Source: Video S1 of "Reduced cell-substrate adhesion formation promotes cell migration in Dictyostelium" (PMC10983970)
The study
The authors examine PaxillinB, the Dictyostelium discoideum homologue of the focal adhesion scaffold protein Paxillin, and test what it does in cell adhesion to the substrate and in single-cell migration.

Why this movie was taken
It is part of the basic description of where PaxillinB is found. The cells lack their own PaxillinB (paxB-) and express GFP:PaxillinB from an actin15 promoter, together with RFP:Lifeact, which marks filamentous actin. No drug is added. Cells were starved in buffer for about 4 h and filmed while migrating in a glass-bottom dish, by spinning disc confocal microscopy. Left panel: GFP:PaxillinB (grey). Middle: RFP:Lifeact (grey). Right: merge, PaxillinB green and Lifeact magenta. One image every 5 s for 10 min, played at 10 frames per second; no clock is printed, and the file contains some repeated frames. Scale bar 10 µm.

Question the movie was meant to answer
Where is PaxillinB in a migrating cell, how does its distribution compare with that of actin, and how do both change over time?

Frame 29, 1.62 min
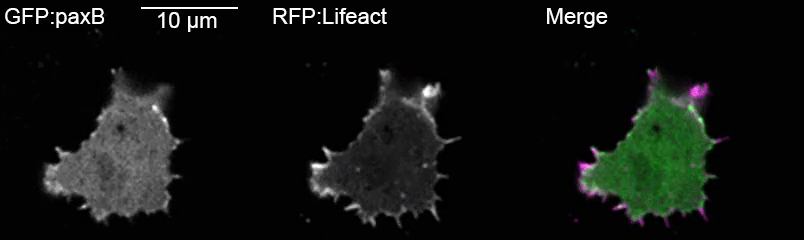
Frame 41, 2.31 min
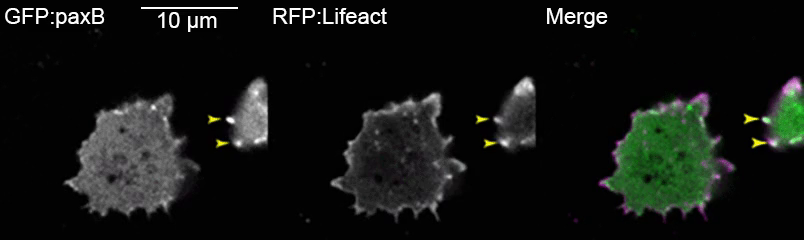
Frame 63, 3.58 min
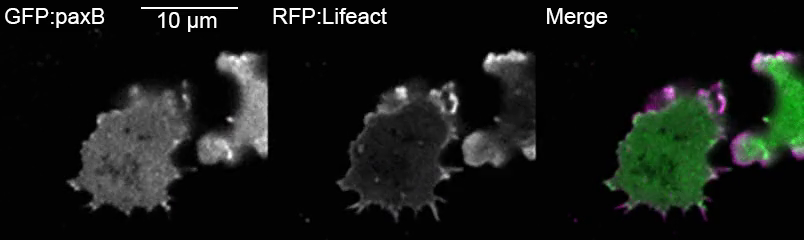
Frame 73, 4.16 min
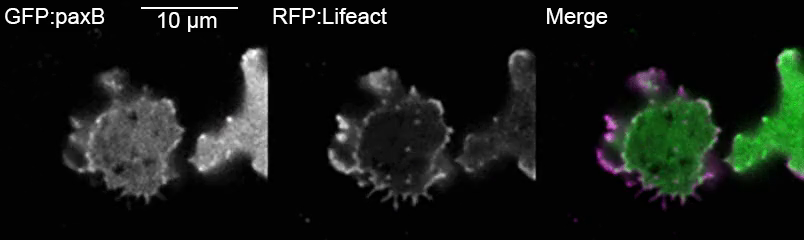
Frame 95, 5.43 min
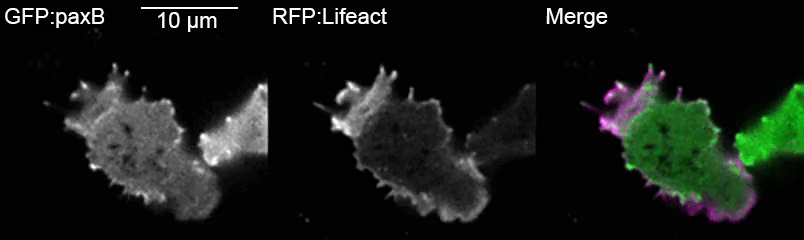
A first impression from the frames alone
PaxillinB persists as a thin, sometimes beaded line on the former margin after the membrane and actin front have moved beyond it. Seen: at 0.52, 3.41, 5.95, 7.63-7.86 and 9.02-9.13 min an actin-rich bulge lies outside a sharp PaxillinB line. The line stays where the old edge was and fades as cytoplasm fills in; at 3.41 min it is broken into beads. The notes record one case where actin left the line before PaxillinB did. Known: in Dictyostelium blebs the membrane detaches and an old actin cortex (scar) is left to disassemble. Inference: PaxillinB may bind the relict cortex or cortex-membrane linkers independently of substrate adhesion, giving a second PaxillinB pool that adhesion alone does not explain. Beading could mean the scar breaks up around former adhesion points. Against pure blebbing, several bulges are actin-rich in their first image, and 5 s sampling can miss a bare-membrane phase.

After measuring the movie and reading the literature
Paxillin sometimes marks the amoeba's former edge
In one crawling amoeba, the adhesion protein paxillin stayed behind as a line on the old cell edge in 6 of 8 automatically found places where a new protrusion overran it, but it clearly outlasted the actin there in only 3 of the 8.

When a Dictyostelium cell throws out a new bulge, one expects adhesion and cortex proteins to be rebuilt at the new edge. In this cell some PaxillinB stays put. A line, often beaded, remains where the edge had been while the surface moves 2-3 um beyond it.

The line is real. Traced in three events, it stands well above the same tracing run through the cell interior, for example 65% against 6% at B frame 106, with cytoplasm nearly equally bright on both sides, so it is not the border of a dim bulge. Panels align, and timing uses the 121 unique images.

How general is it? A detector found eight usable overrun events in this one cell. PaxB stayed for at least two frames in six. It stayed alone, with Lifeact at background, for at least two frames in three; in three others Lifeact lasted as long or longer. By tracing, the lag is 18 s in A, 15 s in B and 4 s in C, the last below one frame. Part of the B lag depends on background: seen from the inner side, Lifeact was still raised at frame 106, though not much at 107. So actin leaving first is a feature of some events, not a rule. The scoring threshold was set after seeing the data.

In the pre-latrunculin movie, the only other cell with both markers, 2 of 8 PaxB-enriched margins behaved this way, in short patches. In the vinculin movie one beaded PaxB row, with VinculinB on its early beads, stayed as the margin passed it. TIRF and talin movies show no clear line by eye.

The cause is untested. Spots on the margin before the bulge came, and the vinculin-bearing row, favour contact sites strung along the rim and overrun by an actin-driven protrusion. A bleb scar is less likely, since the bulges are 1.9-4.5-fold enriched in Lifeact relative to GFP when first measurable, but phases shorter than 5 s could be missed. One plane cannot separate ventral from lateral, and a membrane fold is not excluded.

The paper describes PaxB foci that co-localize with actin; Figures 2, 5 and 6, Supplemental Figure 1 and the passages read do not mention an old-edge line. The nearest paper opened, on PaxB in blebbing, images actin rather than PaxB in the passages read. Older PaxB imaging papers could not be read.

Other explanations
1. Bleb scar (first reader). For: old-edge line that fades. Against: bulges are already Lifeact-rich when first measurable; Lifeact/GFP, bulge over body, about 1.9 (A frame 6), 2.3 (B 102), 4.5 (C 133) from a check flanks. A bare-membrane phase under 5 s could be missed. About 12%.
2. Relict lateral cortex under an actin-driven protrusion. For: continuous stretches. Against: authors report that LatA abolishes PaxB foci; but Lifeact may miss residual actin. About 18%. (1 and 2 together: 30%.)
3. Optical step or out-of-focus bulge. Fits early frames only; fails when cytoplasm is equal on both sides. About 3%.
4. Membrane fold at the bulge base. No membrane marker, so not excluded. About 9%.
5. Detection: Lifeact ridge hidden by bulge glow, giving a false lag. Some support (B frame 106, inner-side excess still +67%); less at B 107 and in event D (PaxB/Lifeact z 9/-1, 7/-1). This threatens the lag, not the line itself. About 20% that the lag is largely this.

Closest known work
Nearest opened: PMC12869658 (passages), PaxB in Dictyostelium blebbing. Same: PaxB, old cortex (actin scar) degraded while a new one forms. Differs: cells express LifeAct-GFP under agarose; in the passages read PaxB itself is not imaged. Left as new: PaxB itself seen on an overrun margin, sometimes after Lifeact has gone.
PMC12505270 (passages): PaxB+/VinB+ puncta outlast PaxB+/VinB-; puncta, no old-margin line in passages read.
PMC12699424 (abstract only): TalA linker and old-cortex disassembly in bleb model.
Search abstracts only, not opened: PMC6449030 (talin A/B on different actin subsets), PMC3749209 (paxillin on strained stress fibres by LIM domains), PMC6375592 (cortex and membrane in blebs).
PMC3147424 (Pribic 2011) attempted, not in the collection; Bukharova 2005 and Patel 2008 not read, so an earlier image of such a line is possible.

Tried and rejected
Misregistration (0 px), held frames and the edge of an empty bulge rejected as causes of the line. A universal PaxB-after-actin order was tested and not upheld: 3 of 8, C lag 4 s. General repeat in S3 not upheld: 2 of 8; that detector is noisy, with several one-frame depth jumps and margins that start below background. Beading as break-up not supported: beads predate the bulge. Bleb origin not favoured. VinculinB loss in S5 not claimed: mApple dims. S5 frame 19 repeats frame 1, so no S5 timing is given. Decay fits beyond half-fall not made.

